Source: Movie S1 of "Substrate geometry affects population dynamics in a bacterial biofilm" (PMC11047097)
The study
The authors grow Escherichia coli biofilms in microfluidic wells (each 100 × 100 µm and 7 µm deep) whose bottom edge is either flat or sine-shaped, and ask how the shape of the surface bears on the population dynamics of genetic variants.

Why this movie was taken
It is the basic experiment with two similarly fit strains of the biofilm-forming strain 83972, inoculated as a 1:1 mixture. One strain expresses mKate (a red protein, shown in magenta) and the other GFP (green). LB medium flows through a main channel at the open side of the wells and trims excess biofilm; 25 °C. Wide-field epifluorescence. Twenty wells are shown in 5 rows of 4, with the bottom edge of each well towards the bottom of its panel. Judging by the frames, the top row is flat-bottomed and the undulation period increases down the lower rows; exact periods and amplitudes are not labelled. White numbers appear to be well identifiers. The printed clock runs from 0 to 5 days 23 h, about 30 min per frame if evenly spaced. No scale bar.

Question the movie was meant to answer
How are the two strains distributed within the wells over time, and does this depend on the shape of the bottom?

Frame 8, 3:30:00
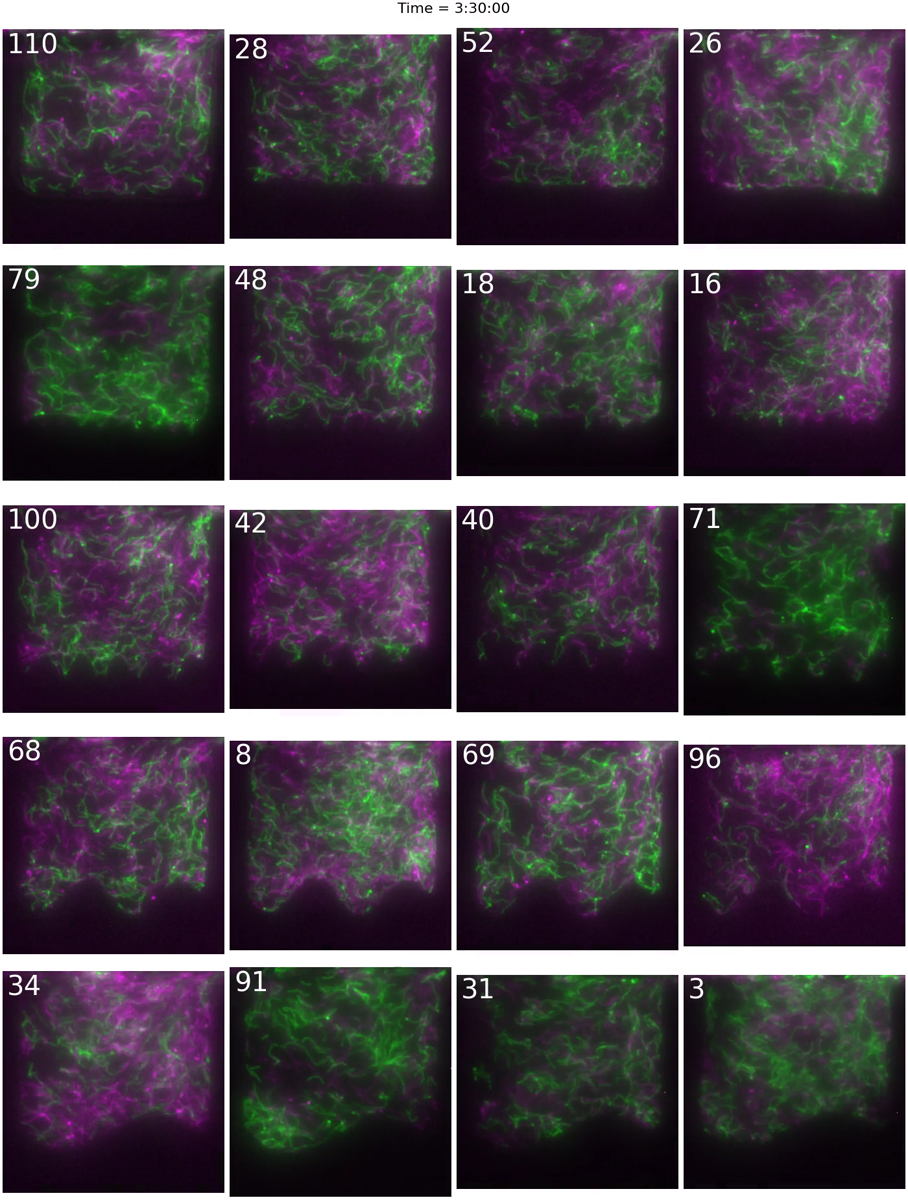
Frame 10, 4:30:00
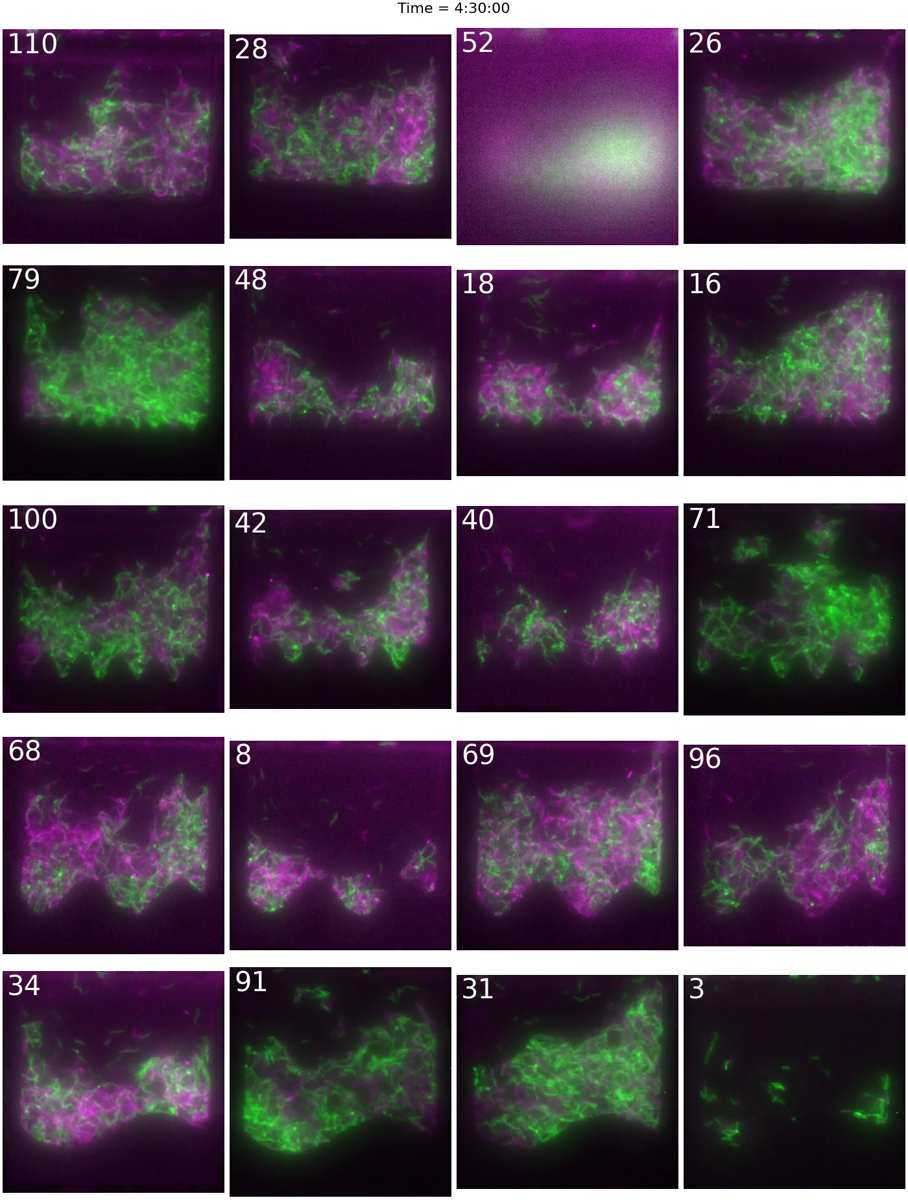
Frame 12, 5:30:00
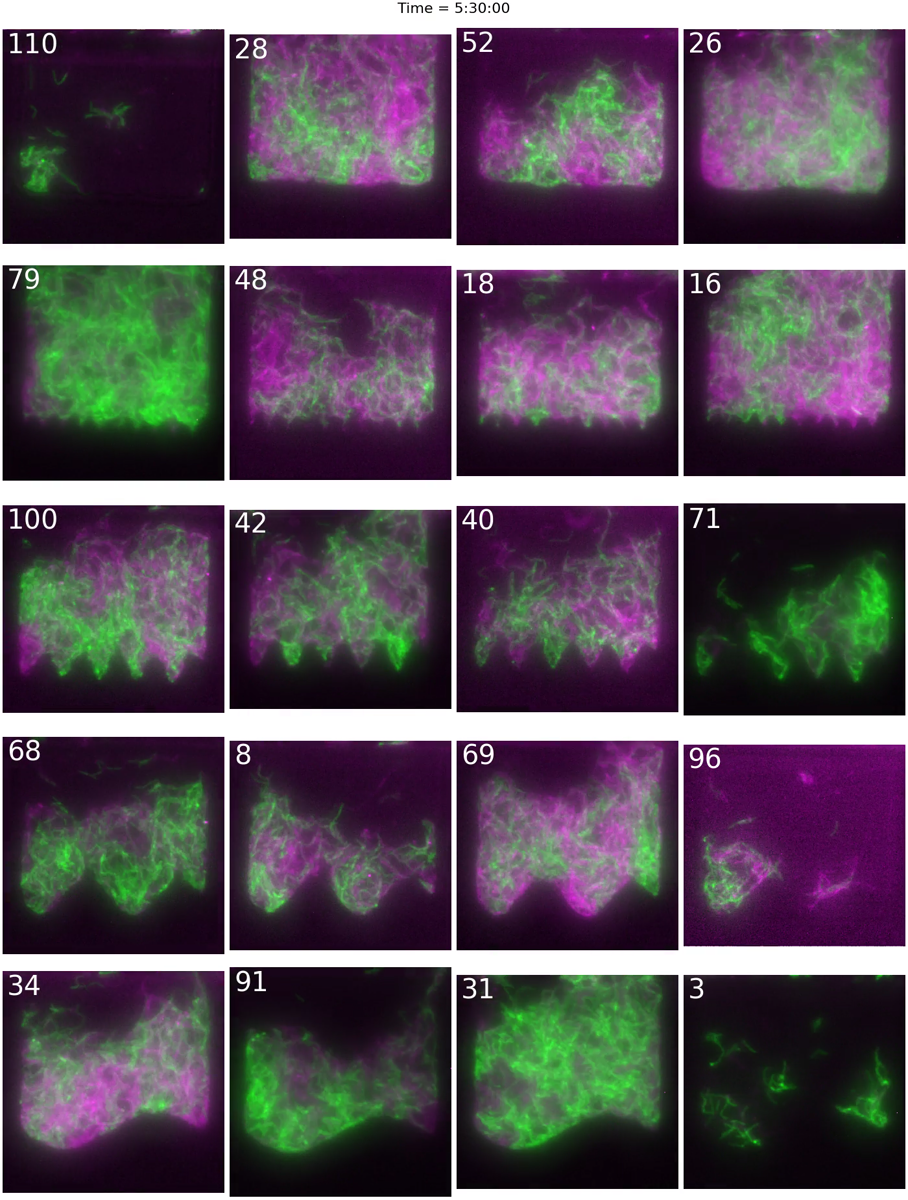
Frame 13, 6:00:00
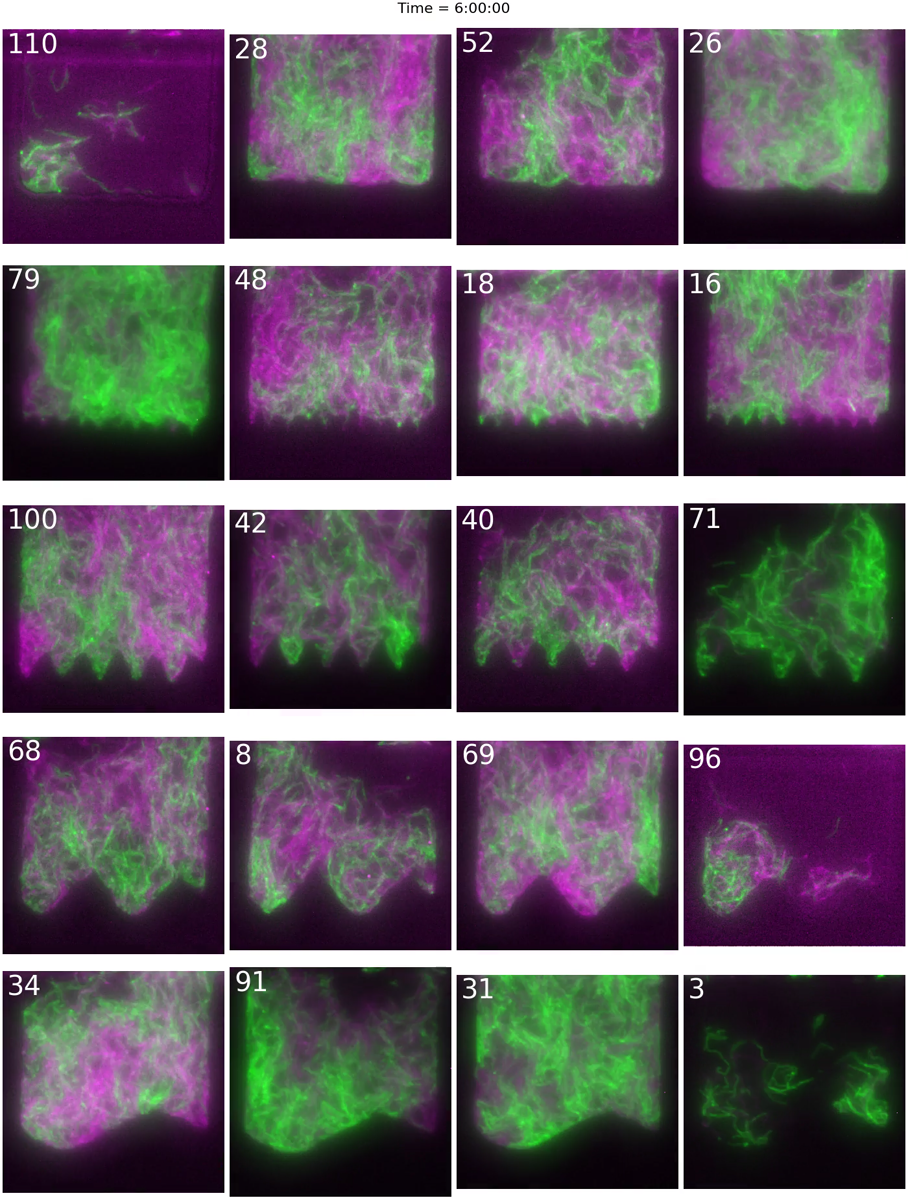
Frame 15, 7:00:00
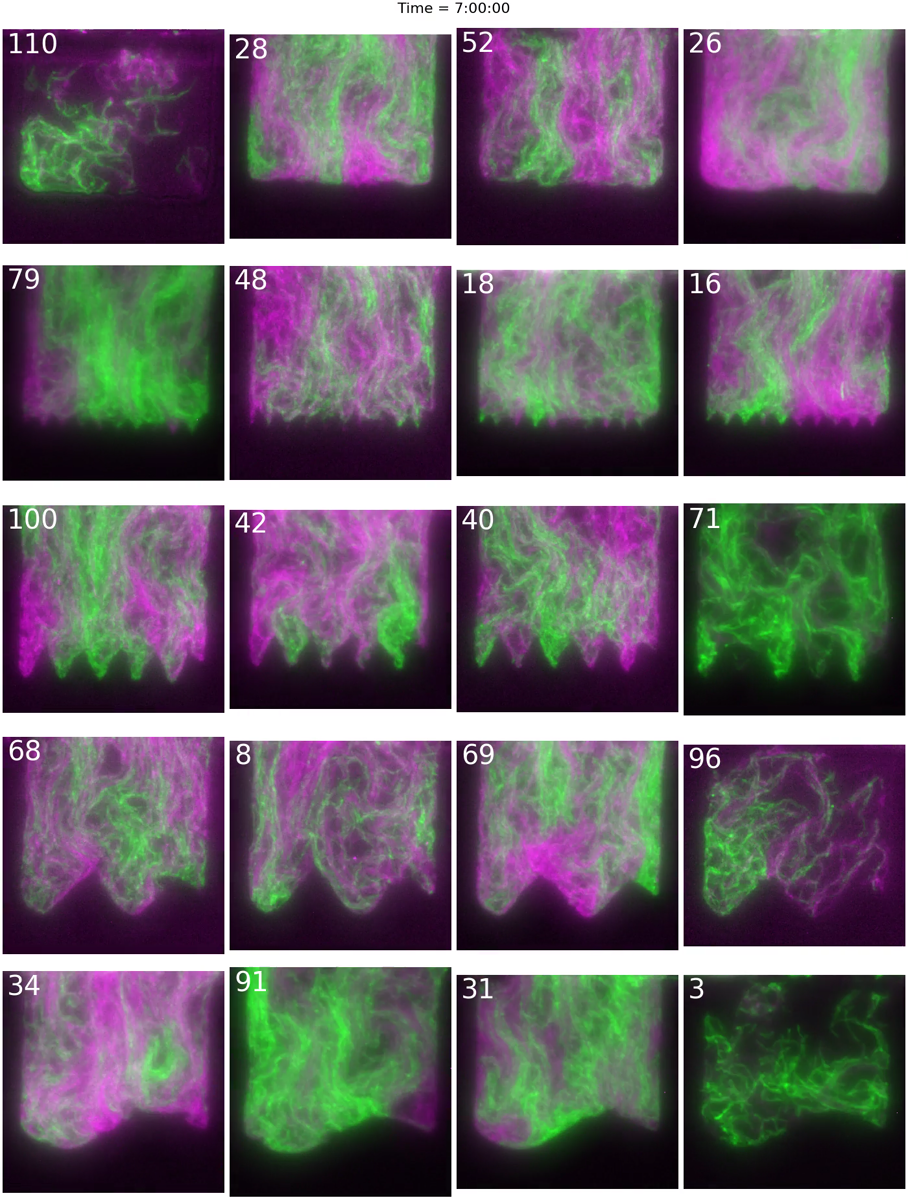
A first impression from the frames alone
Order of the early mat loss follows the well numbers, suggesting one travelling or instantaneous event rather than independent peeling. Seen: at 4:00 (frame 9) only wells 3 and 8, the two lowest identifiers, have emptied. By 4:30 nearly every readable well has retreated from the channel. The further losses or retreats by 5:00-5:30 (110, 96, 71, 91, 68) all fall among identifiers of 68 or more, whereas wells 16-48 are already refilling. The notes treat the loss as near-synchronous at first, then as well by well, and did not use the identifiers. Inference: if identifiers reflect position along the channel, a detaching disturbance (bubble, flow surge, nutrient or signal front) may have passed along it. If they reflect imaging order, one abrupt event during the frame-9 scan could appear in only the last-imaged wells first. Well 52 is a defocused bright haze at 4:30, which could be an air interface or simply a focus failure. Wells 79 and 100 break the late trend, so it is not strict. This matters because the event chose the founders of the following days.

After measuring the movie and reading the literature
Early biofilm loss comes later down the channel
About four hours into the experiment young bacterial mats were torn back in nearly all of 20 wells within about an hour, and wells near the inlet of the flow channel lost and regrew theirs before wells further downstream, but why, and whether the order of imaging contributes, is untested.

What cannot be tested comes first: there are no per-well acquisition times, scan direction or pump record, and only 20 wells. The cause is therefore inferred.

Four hours after inoculation the wells are filled by a loose filamentous mat. At 4:00 two of twenty wells, 3 and 8, are empty. At 4:30 most of the other 18 have drawn back, 15 by a set brightness criterion. In the next half hour 10 of 11 wells numbered 48 or less refill, against 0 of 8 numbered 68 or more, most of which lose material again. Allowing for a cut chosen by eye, and shuffling only within bottom shape, p = 0.001.

The numbers are positions. Fig. S5A counts them from the inlet along one side and back along the other, and counting in blocks of thirty predicts the bottom shape of 20 of 20 wells. The inlet end therefore goes first. The first reader's refutation condition, arbitrary labels, is not met.

This is not a smooth front. There is no further order within the high block, the order inside the low block is not graded in the expected direction, and wells 79 and 100 barely follow the late trend. The medium would cross these wells in about a minute, so one simple passing disturbance does not fit, and neither does one instant, since most downstream wells lose material twice.

I favour real inlet-to-outlet sloughing at about 50%. If the stage visits positions in numerical order, as the snaking numbers suggest but nobody states, the empty wells were photographed before the full ones, so imaging order cannot create the pattern. Imaging in reverse order still could, about 25%; my search for scan direction was uninformative. The authors report faster growth near the inlet, which could bring upstream mats to a removable size sooner. Against that, their measurement starts at 20 h, my own early growth measurement failed, and downstream wells did not refill more slowly.

The trigger is unknown. Fast flushing pulses are stated to begin only after 8 h, and no well collapses again after frame 11. No bubble is seen; well 52 is best read as a focus failure. Movie S2 shows one of four wells thinning, alone, at 10 h.

The source text and figures I examined do not report the loss. The nearest outside paper opened, PMC5460265, strips young biofilm with bubbles. What is left as new is its timing along the channel; effects on later founders were not measured.

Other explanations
1. Scan phase: one or more chip-wide pulls, with high numbers imaged first. FOR: would reproduce every block. AGAINST: needs a long scan against the numbering. Search for split stage jumps gave only jitter, so undecided. About 25%.
2. Mixture: a shared trigger acting on mats of different maturity, plus some scan phase. About 15%.
3. Independent peeling per well. FOR: S2 well 13; wells 79 and 100 are exceptions. AGAINST: near-synchrony (15 of 18 in one interval) and the position split. About 10%.

Triggers, judged separately, none shown:
- Air bubble. FOR: bubbles strip young biofilm elsewhere (PMC5460265). AGAINST: 0 of 20 wells show an interface; well 52's 4:30 image is featureless defocus, sharp a frame later; carried transit about 1 min. About 10%.
- Programmed fast pulses. FOR: would hit all wells repeatedly. AGAINST: stated to start after 8 h; 0 of 20 wells collapse after frame 11. A clock offset is not excluded. About 20%.
- Ordinary shear on a weakly anchored mat or an unlogged flow surge: the remainder.
Bottom shape or display scaling: unlikely (under 3%); the split survives shuffling within shape (p = 0.001).

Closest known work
- PMC11047097 (source, opened): same movie. Reports faster growth near the inlet, but not the early loss or its order. What is left as new: timing of the loss along the channel.
- PMC5460265 (opened, passages): nearest outside case. Controlled bubbles at 250 um/s disrupt Pseudomonas biofilm patches 4-12 h old. Same: abrupt loss of young biofilm in a microchannel. Differs: imposed bubble, no ordering along a row of wells.
Abstracts only: PMC6428822 (nearly static bubbles), PMC12844980 (S. aureus growth, exodus, regrowth), PMC4511412 (model of discrete sloughing), PMC6637047 (S. aureus towers breaking off downstream). Six searches found no position-ordered mat loss.

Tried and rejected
Whole-panel phase correlation returned zeros; a slower edge script returned nothing; the faster one gave only jitter. Early growth by skeleton length failed: near zero in visibly filled wells, so its correlations are not used. Threshold fill failed in 96 and 52. Flow direction: remaining mat higher on the right in 15 of 19 wells (p = 0.02) and later sectors lean right in 16 of 20; consistent with rightward flow, but 4 disagree each time and several leans are unstable. Frames 1-4 haze gave no usable order by eye. My first draft favoured scan phase; opening Fig. S5 lowered it.

